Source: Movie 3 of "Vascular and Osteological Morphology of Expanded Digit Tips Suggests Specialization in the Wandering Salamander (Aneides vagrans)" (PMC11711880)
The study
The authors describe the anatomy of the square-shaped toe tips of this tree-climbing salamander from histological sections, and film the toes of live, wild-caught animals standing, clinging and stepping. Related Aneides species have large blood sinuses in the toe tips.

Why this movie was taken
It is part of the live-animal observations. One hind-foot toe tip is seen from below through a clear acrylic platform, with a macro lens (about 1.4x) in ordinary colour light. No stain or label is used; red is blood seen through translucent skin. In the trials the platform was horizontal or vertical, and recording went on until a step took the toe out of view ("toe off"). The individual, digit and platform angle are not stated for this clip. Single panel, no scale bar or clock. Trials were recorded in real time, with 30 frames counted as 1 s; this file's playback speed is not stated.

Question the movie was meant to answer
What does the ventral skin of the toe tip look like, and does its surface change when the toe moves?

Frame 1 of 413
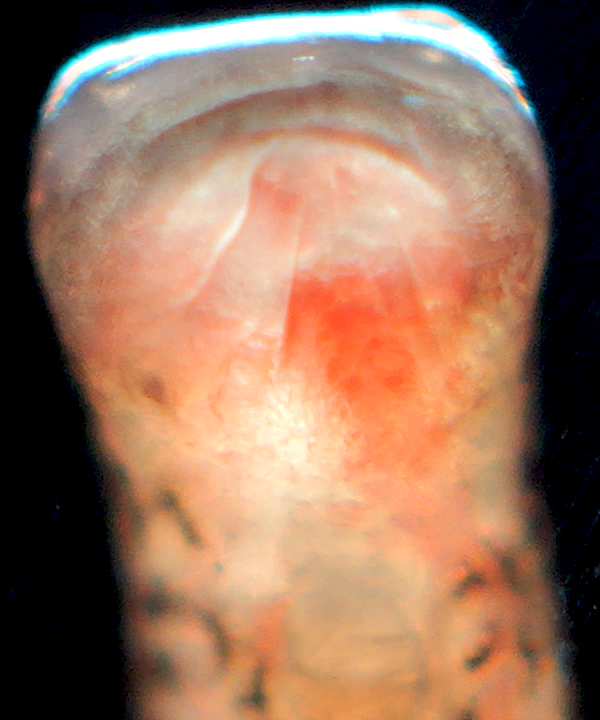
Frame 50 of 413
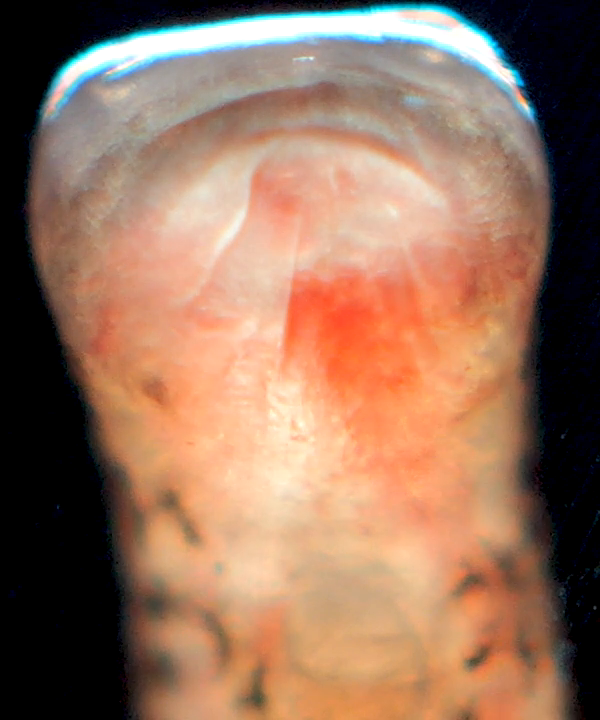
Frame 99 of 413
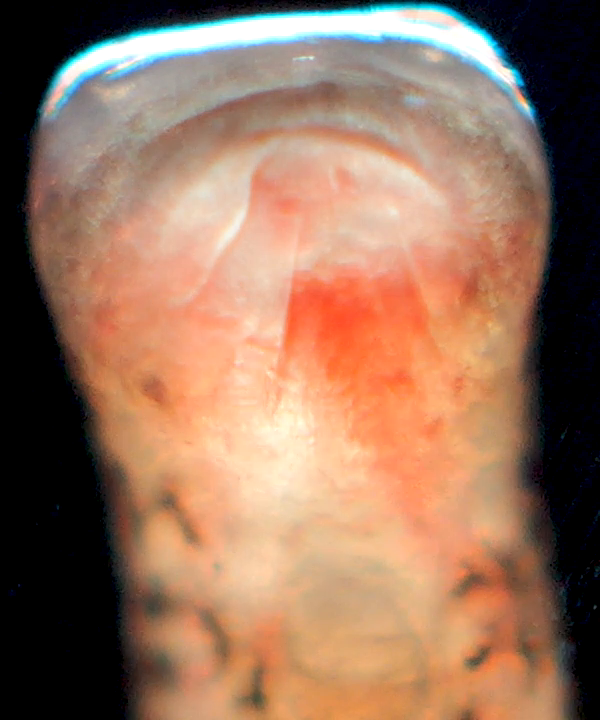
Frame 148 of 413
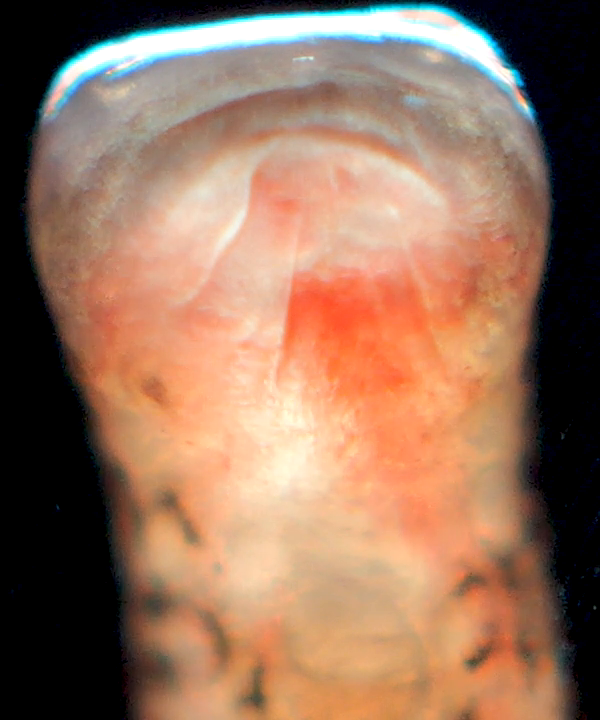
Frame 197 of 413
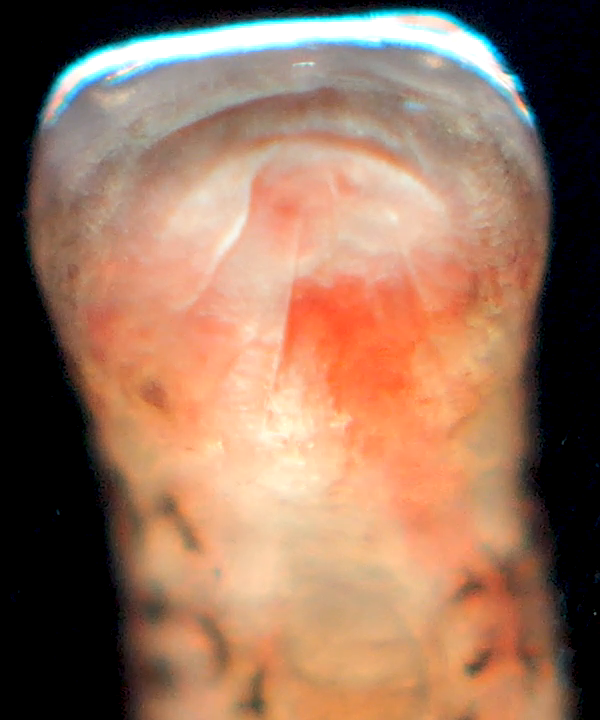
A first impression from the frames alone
One toe tip holds blood very unequally on its two sides for the whole grip. Frames: through more than nine seconds of nominal real time, one side stays densely red up to a straight inner border while the other is only pink. My notes report tipward streams on both sides, so the paler side is perfused. Inference: either the two sides are loaded differently, or they are separate blood spaces that can fill independently. Independent filling might let one toe conform to uneven bark. A fixed anatomical asymmetry is the plain alternative.

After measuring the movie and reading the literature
Salamander toe tip redder on one side
In one filmed salamander toe, one half of the tip looks much redder with blood than the other for an entire nine-second grip although blood streams into both halves, an unevenness the paper's authors already describe.

What cannot be tested comes first: force was not measured, and this is one placement of one toe, so neither load nor a fixed difference can be settled here.

The observation itself is real. The right inner pool is redder than the matching left region in 286 of 286 frames, with a red-to-green log ratio of 0.76 against 0.34; the bloodless pad is 0.07. Moving the mirror line over 40 pixels does not change that. The inequality is local, though: just distal to the pool it falls to 0.01-0.13. Red is clipped in the pool, but unclipped green carries the difference.

The paler half is not cut off from blood. Brightness waves travel tipward in 5 of 5 left strips, lagging three to four frames per 20 pixels in both halves of the grip. The redder half has an inner tipward stream and a weaker outer stream running back; some right and midline strips gave no consistent direction. Pad and joint barely fluctuate.

The straight inner border deserves caution. A skin crease continues from it, and as the toe slides the border breaks into steps and later curves. Folded or pressed skin probably helps draw that edge (inferred), so it should not be read as the septum itself.

Does the imbalance mean independent filling? In this clip the side does not switch before the toe swings away, which a fixed asymmetry would also give. Movie 2, one toe, gives mixed evidence. In 2 of 3 region pairs the left reached half-filling about 200 frames before the right, stable in 5 of 5 box shifts. The mid pair then converged, the pad edge stayed redder on the left in 310 of 310 frames, and the base pair showed no clear stagger and reversed sign. The left-right balance can therefore change in one toe, but unevenly by region; it does not show two chambers acting independently.

The source paper already covers the core. Its Methods name more blood in the right chamber than the left of a single toe as something scored, its Discussion reports uneven distribution between chambers, and its Abstract suggests pressure. Sections show a septum proximally and an undivided cavity distally, and the text reports blood crossing between chambers. The proposed use on uneven bark is close to its statement that fluid pressure lets the tip deform along multiple axes.

All listed figures were opened; none plots left against right. What is added is numbers from two clips. The finding is ordinary for this system and already in print.

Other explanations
1. Fixed anatomical asymmetry of this toe (a larger or shallower right chamber, or thicker left tissue): about 25%. For: the side does not switch in 286 of 286 grip frames nor in the 21 sampled frames to 371; in Movie 2 the pad edge also keeps one side, 310 of 310. Against: in Movie 2 the base reverses and mid converges. Not excluded here.
2. Lighting, viewing angle or skin contact alone: about 10%. For: the border follows folds, red is clipped, the difference nearly vanishes just distal to the pool, and the paper warns of shadows. Against: green differs by 59 counts while red differs by 6.
3. Left half without blood flow: rejected by tipward signals in 5 of 5 left strips.
4. Two sealed compartments: contradicted by the paper's connecting channel; this clip was not shown to contain a crossing.

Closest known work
Nearest: PMC11711880 (source, opened). Same species and filming; it reports uneven filling between chambers, suggests pressure, and describes the septum and channel. Left as new: only left-right numbers for one toe and per-region time courses for another.
PMC6131963 (tree frog Hyla cinerea, opened by keyword): a collagen septum divides the pad into a distal lymph space and a proximal gland space. Same: compartments in a climbing pad. Differs: lymph rather than blood, front-back rather than left-right, no live filling.
PMC6107968, PMC7751017 and PMC13286359: search listings only, not opened. Russell 1981 (gecko) and Krogh 1922 (sequential filling in frog toes) are known only as cited by the source.

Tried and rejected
Drift, duplicate frames and red clipping do not explain the difference. Moving the mirror axis and rows showed that the strong asymmetry is confined to the inner pool. Whole-box green correlations between sides were uninformative. A 0.75-1 Hz power map found coherent pulsing mainly on the left; its summary failed with an indexing error and only the left values printed, so it was redone with controls. A first Movie 2 half-rise calculation gave meaningless values for most boxes because late frames were included, and one digit-side box returned no values; it was repeated to frame 619 with shifted boxes. My first draft said the two sides of Movie 2 become nearly equal; that holds only for the mid pair and is withdrawn for the base and pad edge.

